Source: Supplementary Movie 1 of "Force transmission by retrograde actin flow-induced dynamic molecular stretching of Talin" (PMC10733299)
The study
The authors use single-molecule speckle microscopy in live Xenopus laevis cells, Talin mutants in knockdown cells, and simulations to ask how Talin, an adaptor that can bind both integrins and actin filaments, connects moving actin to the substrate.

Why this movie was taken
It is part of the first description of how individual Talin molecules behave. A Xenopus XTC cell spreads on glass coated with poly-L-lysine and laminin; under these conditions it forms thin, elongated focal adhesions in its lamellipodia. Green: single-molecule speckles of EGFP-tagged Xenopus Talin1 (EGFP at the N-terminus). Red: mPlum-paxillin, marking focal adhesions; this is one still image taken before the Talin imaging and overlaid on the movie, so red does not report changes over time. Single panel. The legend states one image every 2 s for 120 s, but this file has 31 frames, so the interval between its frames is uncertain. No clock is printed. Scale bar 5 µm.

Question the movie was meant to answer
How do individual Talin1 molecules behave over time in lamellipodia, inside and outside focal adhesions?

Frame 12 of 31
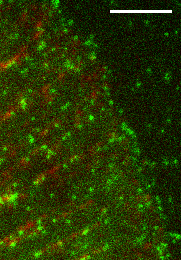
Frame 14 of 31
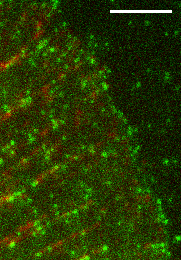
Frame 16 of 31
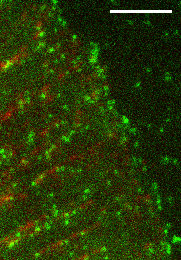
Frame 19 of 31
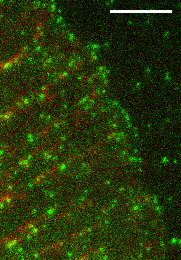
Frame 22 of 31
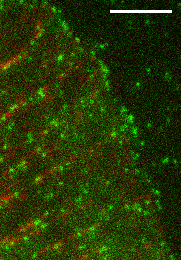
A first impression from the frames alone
Talin travels down the shaft and stalls at its rear tip, apparently twice at the same place. Seen: the Talin signal left in the rear part at frame 11 shifts toward the cell body until about frame 15. It then barely moves through frame 18, at the rear tip of the paxillin, and is faint at frame 19. A fresh signal starts farther forward around frames 20-22, drifts rearward and reaches nearly the same tip around frames 27-29 before being lost. The notes describe the creep and the losses, but not the repeated slowing at one end point. Inference: the rear tip may be a catch or release site, where actin-carried Talin meets a firmer anchor, slower actin or an unloading step. Chance, merging speckles and localisation error are alternatives, and there are only two examples.

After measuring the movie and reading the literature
Talin pauses, but not at the rear tip
Of two talin signals said to stall at the rear tip of one adhesion, one hesitates near the tip and a signal then continues past it, while the other waits farther forward and crosses the tip at full speed, which fits the stop-and-go motion the paper already describes.

Talin can hold the substrate, ride on flowing actin, or diffuse. The first reader saw two talin signals drift along an adhesion and stall at the same rear tip, and suggested a catch or release site. One molecule's identity, actin speed and live paxillin at this tip cannot be tested here, and Movie 2 has no paxillin.

I fitted the spots, removed drift using spots on bare glass, and measured position along the flow relative to the rear paxillin edge. Localisation error is about 0.4 px (30 nm).

One of the two events slows near the tip. Event 1 averages 0.8 px per frame to frame 15, then 0.2-0.3 to frame 18, but at frame 19 the signal is 5 px beyond the edge. In several frames the blob is two overlapping spots; separated, the rear one shows two plateaus and jumps of about 2 px. One hopping molecule and several replacing each other look the same.

The other event contradicts the claim. It is slow in frames 20-24, well inside the shaft, then crosses the tip at 1.3 px per frame without slowing. This resembles a stationary-to-flowing switch.

A third, earlier signal probably held near the tip in frames 1-3, then flowed 10 px past it. So 3 of 3 signals reach beyond the tip and 2 of 3 may pause near it. That second count is the strongest evidence for a local hold, and it is one adhesion in one cell.

Pooled rear edges in this cell show no general stall. All tracks average 0.68 px per frame there against 0.45 overall; moving tracks 0.76 against 0.83 off adhesions. Loss is not raised (12/49 frames, 0.24, against 0.26). Artificial stalls added at rear edges pull the moving-track mean down to 0.48, so a widespread stall would have been seen. Only 14 moving tracks sample these edges, one setting gives a slightly lower speed (0.72 against 0.85), and some links are chance. A stall at a minority of tips remains possible.

The source paper already reports stationary, flowing and switching talin throughout lamellipodia, with rates and, apparently for this cell, a trajectory map; its fast-tracking figure shows the switch itself, and its supplement shows actin moving on through adhesions. I found no analysis against distance from the rear tip. Talin stick-slip is known; the cited study of actin slowing could not be opened.

Conclusion: ordinary switching with speckle overlap, about 80%; a hold or release site at this tip, about 8%. Binding states are inferred, not seen.

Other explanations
1. Speckle replacement or merging makes event 1 look like a creep then a stall. About 50% as a contributor to event 1 (compatible with the best explanation, so not exclusive). For: two spots in 5 frames, 2 px jumps. Against: one dominant spot of similar brightness in frames 14-17.
2. This rear tip is a specific hold or release site for talin. About 8%. For: event 1 plateau and the earlier spot's probable hold. Against: event 2 crosses at 1.3 px/frame, all 3 signals go beyond the edge, no excess loss or slowing at pooled rear edges.
3. Actin slows at the rear tip. About 3%. For: the paper cites earlier work in which actin slows within 0.5 µm of the outer edge of mature adhesions. Against: event 2 and the earlier spot flow there normally; supplementary Fig. 1 shows continuous actin motion in adhesions. No actin channel in this movie.
4. Drift or localisation noise alone. About 9%. Against: drift removed; plateau improbable at normal flow speed. For: 15% if the true flow is slow and noisy.

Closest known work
PMC10733299 (source, opened): nearest. Same molecule, same cell type, reports stop-and-go switching and rates; does not resolve position along an adhesion. What would be left as new is only a possible repeated hold near one tip, which is not established.
PMC3243729 (opened, passages): talin stretched and released by rearward actin in stick-slip cycles; two-colour stretch, not travel along an adhesion.
PMC8553091 (opened, passages): model of lamellipodial flow and adhesion drag; no talin tracks.
PMC2535565 (opened, passages): actin flow slows where adhesions form; not single talin molecules.
PMC5539652 (opened, passages): review of speckle microscopy; no tip stall found.
Yamashiro 2014, PMC3967967 (could not be opened; known only through the source): actin slows within 0.5 µm of the outer edge of mature adhesions.
PMC8149821 (abstract only): single-protein tracking of kindlin in adhesions.

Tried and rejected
A check failed on an import; the first population script crashed on an empty glass class and was rerun. Shuffling frames gives 34 chance tracks against 166 real ones of at least 4 frames, so about one in five links may be false. The linker predicts 0.5 px per frame, which can bias slow and fast tracks alike. The flow-then-stall reading of event 1 beats a line for frames 11-18 (chi-square 5.2 against 10.3), but adding frame 19 reverses this (40.6 against 20.3) and the blob splits in two. In event 2 a switch from stationary to flow fits better than a line (20.5 against 32.5), though neither fit is good. Frame interval unresolved: 0.94 px/frame is 38 nm/s at 2 s or 19 nm/s at 4 s, and Table S1 gives 24-33 nm/s, so results stay in px/frame.

